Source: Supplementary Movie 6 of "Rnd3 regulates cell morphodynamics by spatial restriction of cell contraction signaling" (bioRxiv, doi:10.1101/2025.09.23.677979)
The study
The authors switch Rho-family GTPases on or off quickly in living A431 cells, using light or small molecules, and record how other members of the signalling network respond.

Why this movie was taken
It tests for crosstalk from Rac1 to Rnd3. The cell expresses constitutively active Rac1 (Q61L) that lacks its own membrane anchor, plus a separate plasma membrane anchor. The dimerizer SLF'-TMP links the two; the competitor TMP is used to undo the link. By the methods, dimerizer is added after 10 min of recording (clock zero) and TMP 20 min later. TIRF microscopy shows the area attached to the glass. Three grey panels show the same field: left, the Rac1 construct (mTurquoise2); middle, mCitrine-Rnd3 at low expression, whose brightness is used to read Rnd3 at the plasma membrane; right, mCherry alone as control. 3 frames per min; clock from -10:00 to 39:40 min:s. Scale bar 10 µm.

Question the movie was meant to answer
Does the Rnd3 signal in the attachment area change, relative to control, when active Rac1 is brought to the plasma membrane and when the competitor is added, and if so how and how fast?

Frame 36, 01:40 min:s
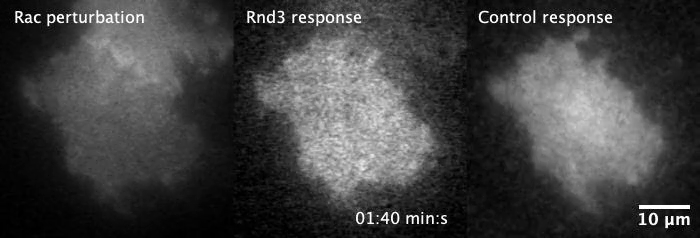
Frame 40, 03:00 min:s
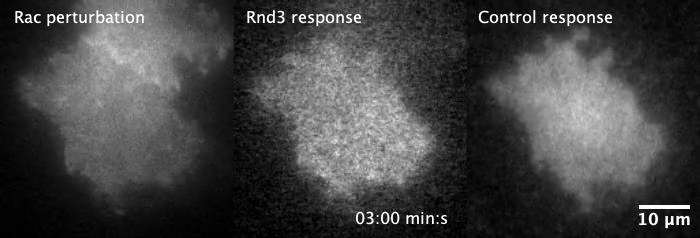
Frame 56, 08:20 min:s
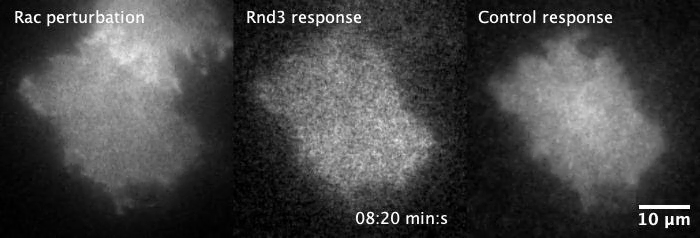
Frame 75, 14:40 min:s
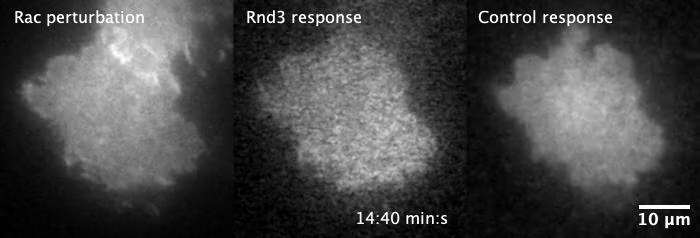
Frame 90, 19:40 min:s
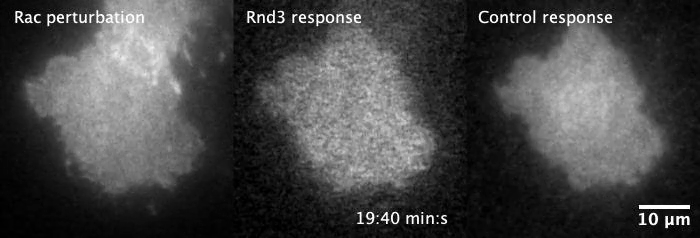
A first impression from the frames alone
The neighbour withdraws its outer edge while active Rac1 is loaded, leaving Rac1-positive puncta. Frames: before and just after dimerizer, the neighbour's Rac1 signal reaches well out beyond the central cell. From about 04:00 dark gaps and finger-like points appear along that outer side. By about 14:00-19:40 its edge lies several micrometres further in, with isolated small spots on the vacated glass. It does not re-spread by the end. Established knowledge: membrane-targeted active Rac1 is expected to drive spreading. Inference: net withdrawal with adherent remnants suggests contraction or migration away, which would fit Rac1-to-Rho activation in A431 cells, and the puncta would be retraction fibres or migration remnants. The earlier notes do not describe this retraction. Because the neighbour is cut off by the field, movement of the whole cell cannot be excluded.

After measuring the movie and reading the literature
A neighbouring cell's edge lobe pulls back
In the one neighbouring cell visible, a flat lobe pulls back by about 6 to 7 micrometres, mostly around 10 to 14 minutes after active Rac1 is sent to the membrane; cells in the same paper without this treatment retreat as far, so a link to Rac1 is not shown, and the spots left behind were already brighter places beforehand.

The cause of this retraction is untested: there is one clipped neighbour, no Rho sensor, no inactive-Rac1 control and no second dimerizer-Rac1 movie. What can be judged is whether the event is real and whether it exceeds what these restless cells do anyway.

It is real. The outer edge of the neighbour's right lobe stayed still for 10 min before dimerizer, then retreated about 6-7 µm, mainly around 10-14 min; 7 of 9 threshold-row combinations give 5.3-7.1 µm by 20 min, two give less. Lobe signal first rose with Rac1 loading and then collapsed while the interior kept brightening, so bleaching or focus does not explain it. The lobe did not return after TMP.

Two details change. The indented lower border preceded dimerizer. Both spots measured lie where the lobe was already locally brighter; one follows overall Rac1 brightness, the other brightens somewhat more than the cell body. They stay fixed as the sheet leaves, as adherent remnants would; their identity is inferred.

Is the size unusual? All 3 cells without Rac1 perturbation reached at least 7 µm; their deepest 20-min retreats had medians of 6.7, 10.6 and 9.0 µm. A stricter match is less comfortable. Edge that had been quiet for 10 min went on to retreat 7 µm somewhere in 10-11 of 15 windows in Movie 4 and 14-15 of 15 in Movie 3, but only 1.3-1.8% and 15-17% of the quiet edge did so; Movie 8 offered no window and the central cell gave 0 of 10. The neighbour's fastest 2-min step is at the top of Movie 4's range. A second flank also began withdrawing only after dimerizer. These count against pure coincidence.

Against a Rac1 trigger, the collapse lags loading, the published Rho response in A431 is transient, the central Rac1-loaded cell did not shrink, and neither cell of Movie 7 shows it, though its light lasts only about 4 min. Relocation of the whole neighbour is also open: its top shifts right at almost constant width.

Figure 3a prints the event without comment, the lobe present at 0 and gone with spots at 20 min; Figs 2, 4, the supplement and the passages read do not discuss it. Nanda et al. 2023 is the nearest work opened and already couples Rac, Rho and retraction.

Verdict: a real retraction, of a size seen without Rac1 perturbation. Spontaneous behaviour is the likelier reading (55%), Rac1-triggered contraction a live minority one (25%), and one cell cannot decide.

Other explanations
(1) Rac1-triggered contraction through Rac1-to-Rho crosstalk (Arhgef11/12), perhaps with Rnd3 loss. For: quiet baseline, then two flanks withdraw; published Rac1-to-Rho activation in A431. Against: main collapse at about 10-12 min, after most Rac1 loading; the reported A431 Rho response is transient; the central Rac1-loaded cell does not shrink (671 µm2 just before, 701-726 during; rises at all three thresholds); Movie 7's control-sensor cell grew (1155 to 1250 µm2 in light); the same dimerizer gave protrusions in Neuro-2a. Untested: Rho was not imaged. About 25%. (2) Whole-cell translocation: left flank moves right and top width is nearly constant (118 px at -10 min, 121 at 20 min). Cannot be excluded in a clipped cell. About 14%. (3) Displacement by the central cell: untestable, about 4%. (4) Focus, drift or scaling artefact: against, fixed puncta and brightening interior. About 2%.

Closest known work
PMC10724141 (Nanda et al. 2023; opened as passages) is nearest: same lab, same Rac1 Q61L dimerizer strategy, and A431 cells. It shows Rac1 activating Rho via Arhgef11/12, transiently in A431, and Rac then Rho in protrusion-retraction cycles. Same: retraction following Rac activity as a normal cycle. Differs: dimerizer-Rac1 was shown on shape in Neuro-2a (protrusion, reversed by TMP); A431 was tested with PA-Rac1. What is left as new is only an unproved possibility, a delayed non-reversing lobe retraction under sustained Rac1 loading in A431, n=1. Not opened, abstracts only: PMC8942371 (Rac1/RhoA timing in protrusion-retraction cycles), PMC9950420 and PMC11473597 (migrasomes on retraction fibres; no such marker here), PMC12113259 (a RhoA GEF giving retraction or protrusion; different protein).

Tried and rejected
Bleaching, focus or scaling as cause (rejected). Both puncta as purely pre-existing labels (held for one; the second brightens relative to the body). Edge in the mCherry panel (failed, neighbour barely visible). Total neighbour area (clipped and overlapped). Top-right body edge by gradient (unstable). Matched quiet-edge test in Movie 8 (no eligible window). Some mask steps in a check are probably segmentation jumps (Movie 8 at 0.45: 13 µm in 2 min; central cell 7.2 µm at 0.25), so its single maxima are weak.

